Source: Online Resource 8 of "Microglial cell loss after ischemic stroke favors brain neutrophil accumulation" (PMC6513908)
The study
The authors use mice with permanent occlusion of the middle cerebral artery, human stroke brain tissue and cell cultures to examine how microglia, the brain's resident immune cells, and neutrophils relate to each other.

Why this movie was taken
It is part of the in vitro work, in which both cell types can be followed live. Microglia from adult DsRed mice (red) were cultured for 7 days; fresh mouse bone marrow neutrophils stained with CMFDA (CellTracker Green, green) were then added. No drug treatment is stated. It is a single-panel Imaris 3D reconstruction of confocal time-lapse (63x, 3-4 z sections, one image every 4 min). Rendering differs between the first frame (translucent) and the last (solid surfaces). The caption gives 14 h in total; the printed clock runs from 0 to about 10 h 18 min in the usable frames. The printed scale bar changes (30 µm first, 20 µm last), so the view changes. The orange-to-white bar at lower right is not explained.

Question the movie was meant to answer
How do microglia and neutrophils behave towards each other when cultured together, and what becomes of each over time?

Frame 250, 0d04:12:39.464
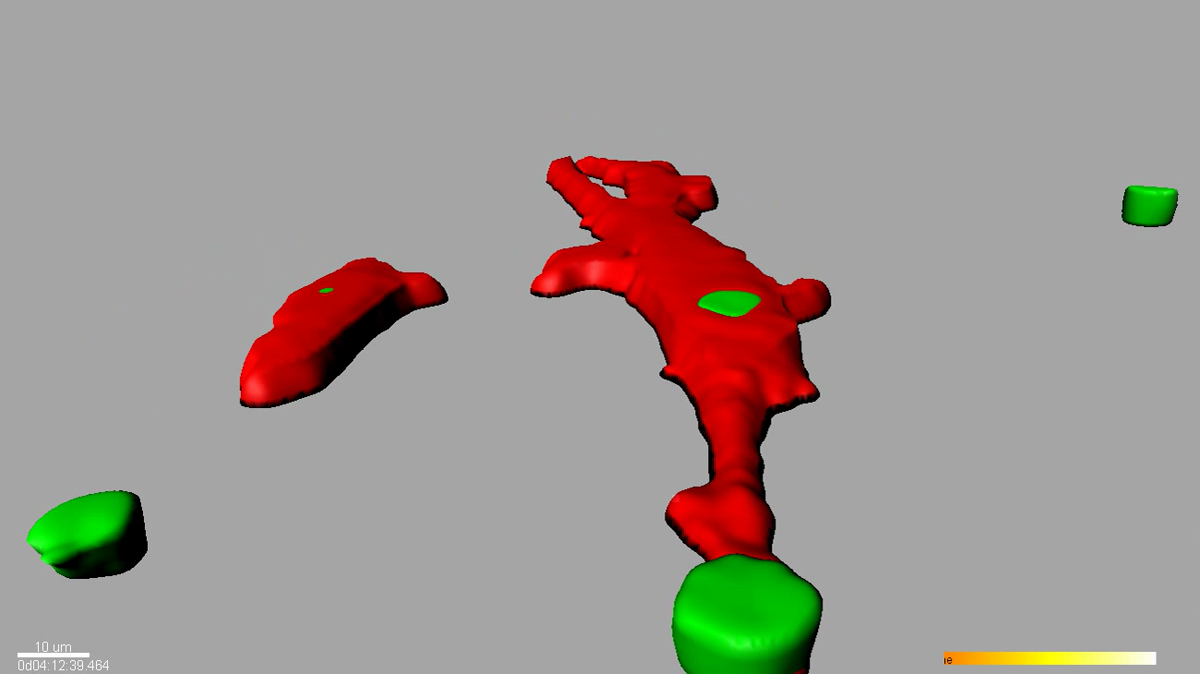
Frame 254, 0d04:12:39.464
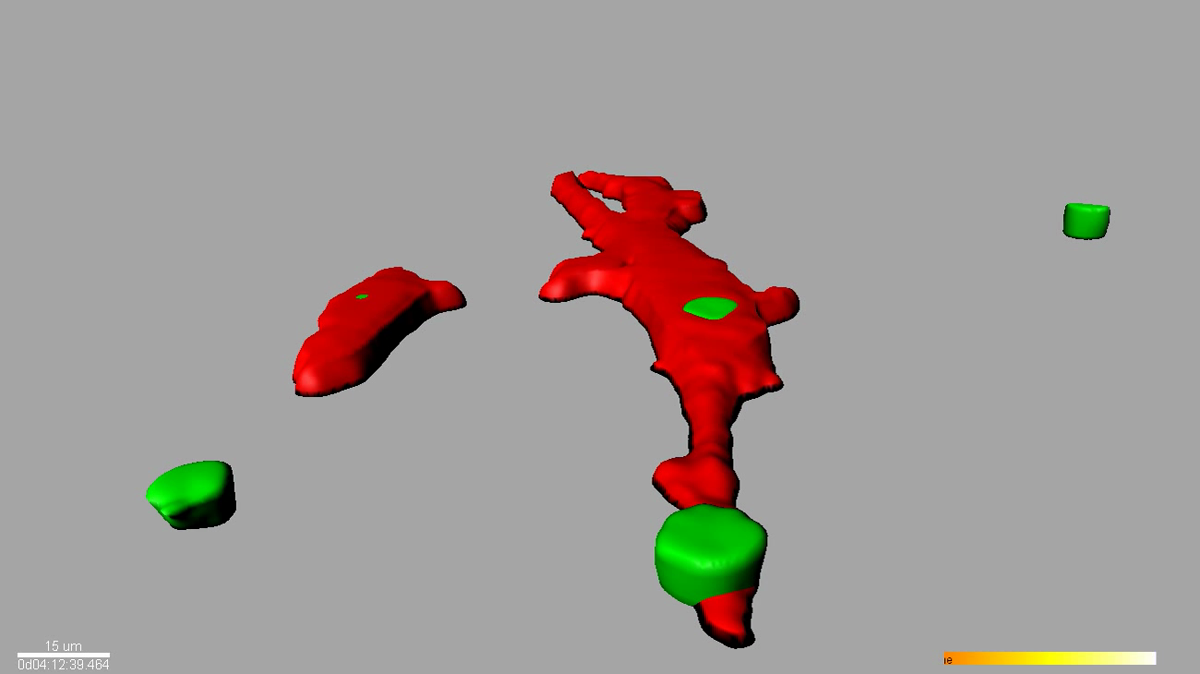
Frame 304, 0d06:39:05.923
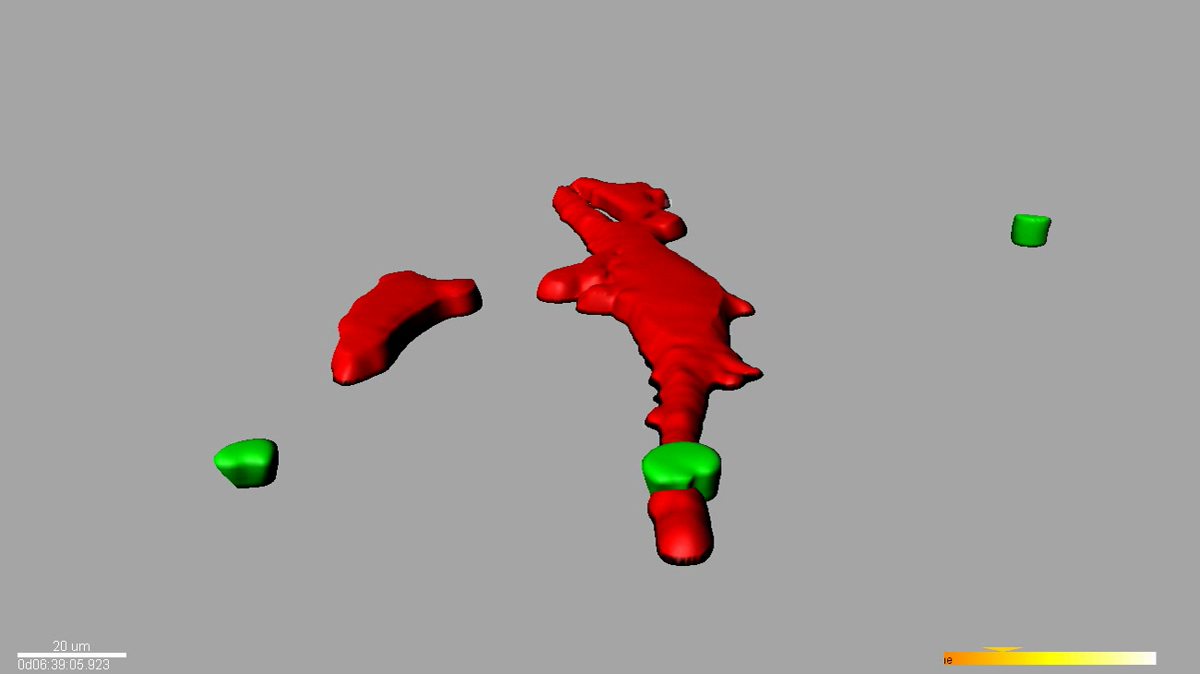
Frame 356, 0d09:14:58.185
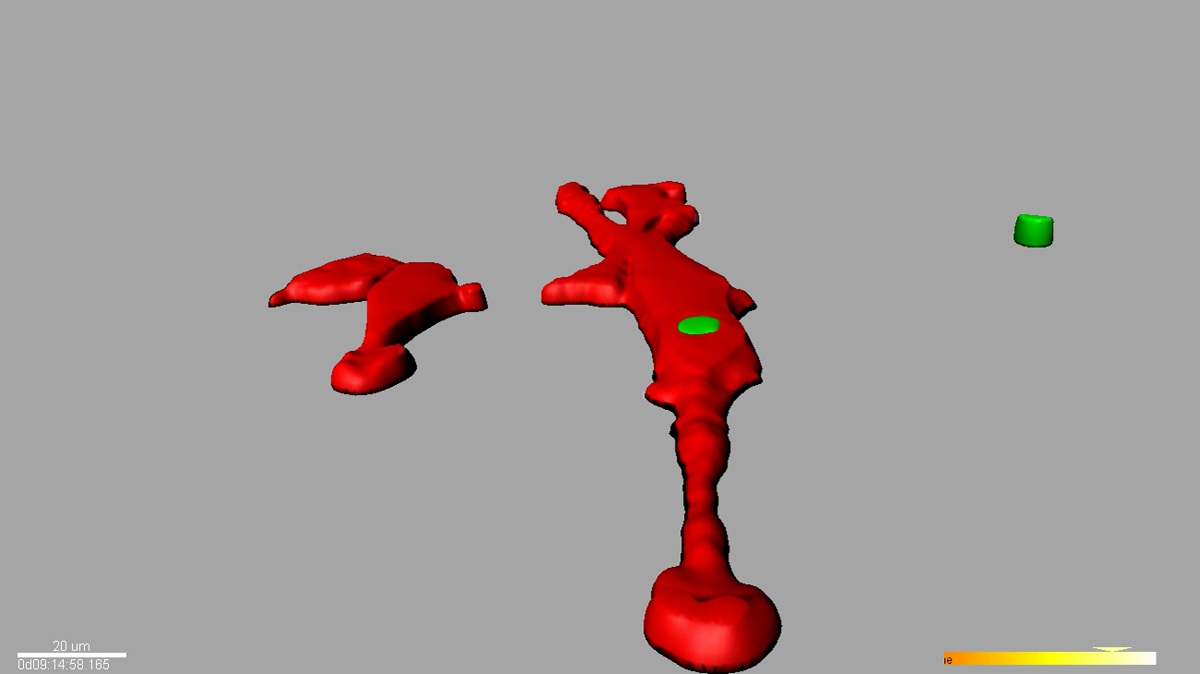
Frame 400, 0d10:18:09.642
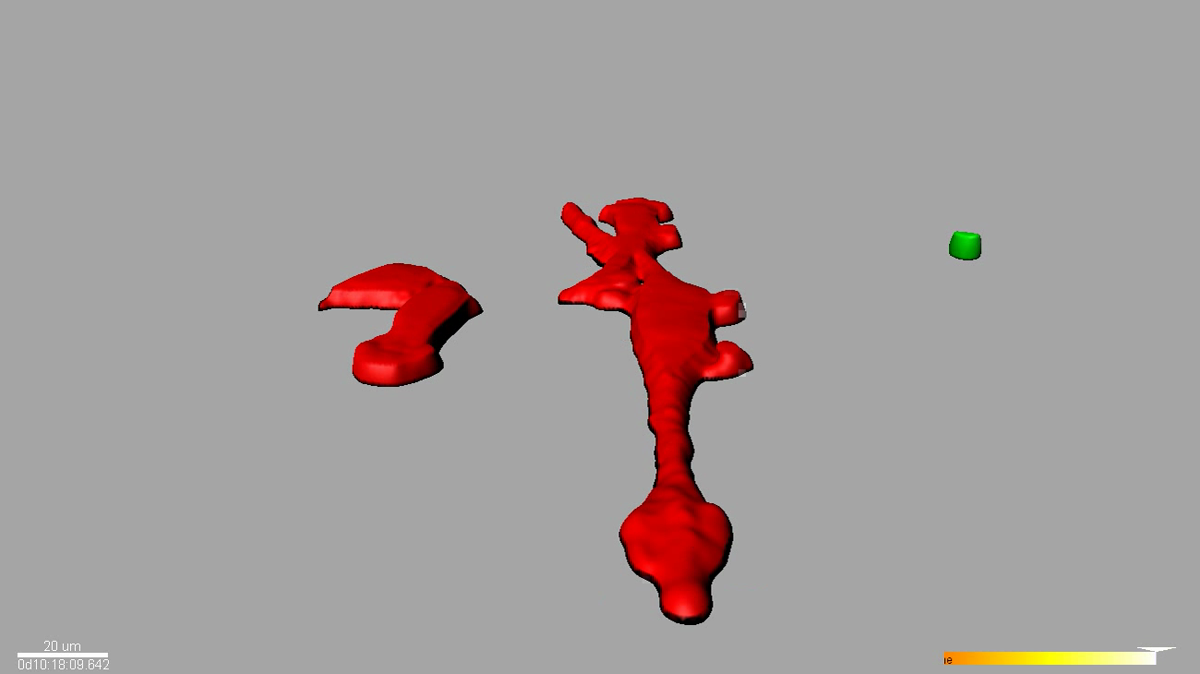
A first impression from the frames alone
Cargo moves inward while the process tip grows outward into a broad pad. Seen: the process first shortens to a stub (about 8 to 8 h 40 min). The neutrophil then runs into the cell body between about 9 h and 9 h 15 min, while the process lengthens and its tip swells into a large lobed pad, still present at about 9 h 28 min. Inference: inward cargo flow and outward membrane delivery may be coupled, as in retrograde actin flow with tip polymerisation. Alternatively, taking in a bulky cell may displace cytoplasm or raise membrane tension, so that the tip inflates. A pad also forms at about 1 h 30 min to 2 h 15 min, when the neutrophils move outward, so the coupling may be coincidental.

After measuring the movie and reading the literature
Cell tip spreads with or without inward cargo
In one cultured brain immune cell, an arm lengthened and spread at its tip just as a swallowed neutrophil was drawn inward, but this happened in only 1 of 2 inward runs, and the same spreading also appeared with neutrophils moving outward or with none visibly moving, so a general link between the two is not supported.

The large microglial cell has a long process on which two neutrophils sit. The reader saw the second run into the body while the tip of the same process grew out into a pad. I read the clock, removed held frames, rectified the oblique view and tracked cargo and tip.

The observation holds. From 8.8 to 9.3 h the neutrophil moves from 70 to 28 µm from a fixed point in the body, while the tip goes from about 100 to at least 121 µm and its distal area rises to 192 µm² from 66 µm² at 8.5 h.

A general coupling is not supported, in one cell with two inward runs. Only one of the two had a growing tip: during the first neutrophil's equally fast run the tip stayed at 106-108 µm with no pad. Of three measured pad episodes, two came with neutrophils moving outward. After 9.4 h the pad narrows and re-forms by eye with no visible moving cargo.

Three results limit this. Tip and cargo are not independent: before 8.1 h, with the tracked neutrophil near the tip, the two moved together (rho +0.53; non-overlapping windows 0.51, p 0.01). In run 2 only the widening clearly came first (8.46 h, 95% 8.30-8.63); lengthening (8.72 h) and the cargo run (8.78 h) started within error of each other. And during run 1 the other neutrophil still sat near the tip. A link that acts only when the last neutrophil leaves therefore remains possible, on one event.

Rendering exaggerates the pad. In the raw view of the same cell (Online Resource 9) the 4.8-5.1 h pad is a faint thin crescent. That file ends before run 2, so the reported pad has no raw check. In the human movie one long cell takes in neutrophils with no pad visible by eye.

The likeliest account, about 0.65, is a tip lamella that spreads and withdraws repeatedly without needing inward cargo, with one cycle coinciding with an inward run. Fluctuating lamellipodia in cultured microglia and persistent inward transport of large phagosomes in macrophages are each documented. Actin, tension, membrane delivery and motors are untested here. The source paper prints the pad in Fig. 6a, panels 4 and 5, without comment in the passages read; Online Resource 10 shows only uptake percentages.

The deciding test is many uptake events with an actin reporter, comparing runs of a last neutrophil, runs with another still bound, and microglia without cargo.

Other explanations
1. State-dependent link: the process re-extends when its last bound neutrophil leaves for the body (about 0.2). For: near-simultaneous onsets in run 2, sign change of the correlation, no pad in run 1 while a neutrophil stayed at the tip. Against: one event; widening starts about 0.3 h before; the tip also extended with a neutrophil near it at 1-2.4 and 4.3-5 h. 
2. General coupling of inward flow with tip growth (about 0.07). Against: absent in run 1, opposite sign before 8.1 h. 
3. Uptake displaces cytoplasm or raises tension (about 0.05). Against: widening precedes run 2; run 1 shows no pad during the run. For: the 4.25 h pad directly follows run 1, so a delayed effect is not excluded. Projected red area, 4581 to 4601 µm² in run 2, is not volume. 
4. Rendering artefact creating the pad (about 0.03). For: threshold surface, 3-4 z sections, pad nearest the camera, so bulk is exaggerated. Against: survives rectification, and an earlier pad is in the raw movie. The run-2 pad has no raw check.

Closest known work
Nearest: PMC3749130 (passages read): cultured microglia have lamellipodia with area fluctuating from 41.7 to 431.1 µm² in control BV2 cells over 60 min; the pads here fall in that range. Same: pulsing lamella. Differs: no phagocytosis. Left as new: only that one such cycle coincided with inward transport of a neutrophil along the same process. 
PMC5719076 (passages read): large phagosomes in macrophages run persistently inward, dynein-dependent, 3-µm ones at 2.3 µm/min; here 0.8-1.0 µm/min, tip not measured there. 
PMC9674339 (passages read): zebrafish microglia engulf by one branch at a time; no tip growth tied to inward cargo in passages read. 
PMC6427835 (passages read): lamellipodia extend to engulf, then retract to internalise; sequential at the same site. 
Searches gave no title or abstract opening describing outward tip spreading coupled to inward cargo.

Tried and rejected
My first reading, that tip and cargo are independent, is withdrawn: the whole-series null for the second neutrophil (rho -0.04) mixed epochs of opposite sign. My claim that the tip started 10-15 min before the cargo holds only for widening, not lengthening. Lagged correlations over ±29 min had no clear peak and suffer the same mixing. Scale-bar normalisation after the camera zoom failed, so pads after 9.4 h are by eye. Total red area is too noisy for volume. The raw-movie pixel count found the 4.8-5.1 h pad but barely the first one (weak rise at frames 33-37; neutrophil edges and track labels interfere), so its silence in run 1 is weak evidence; the rectified rendering carries that point.

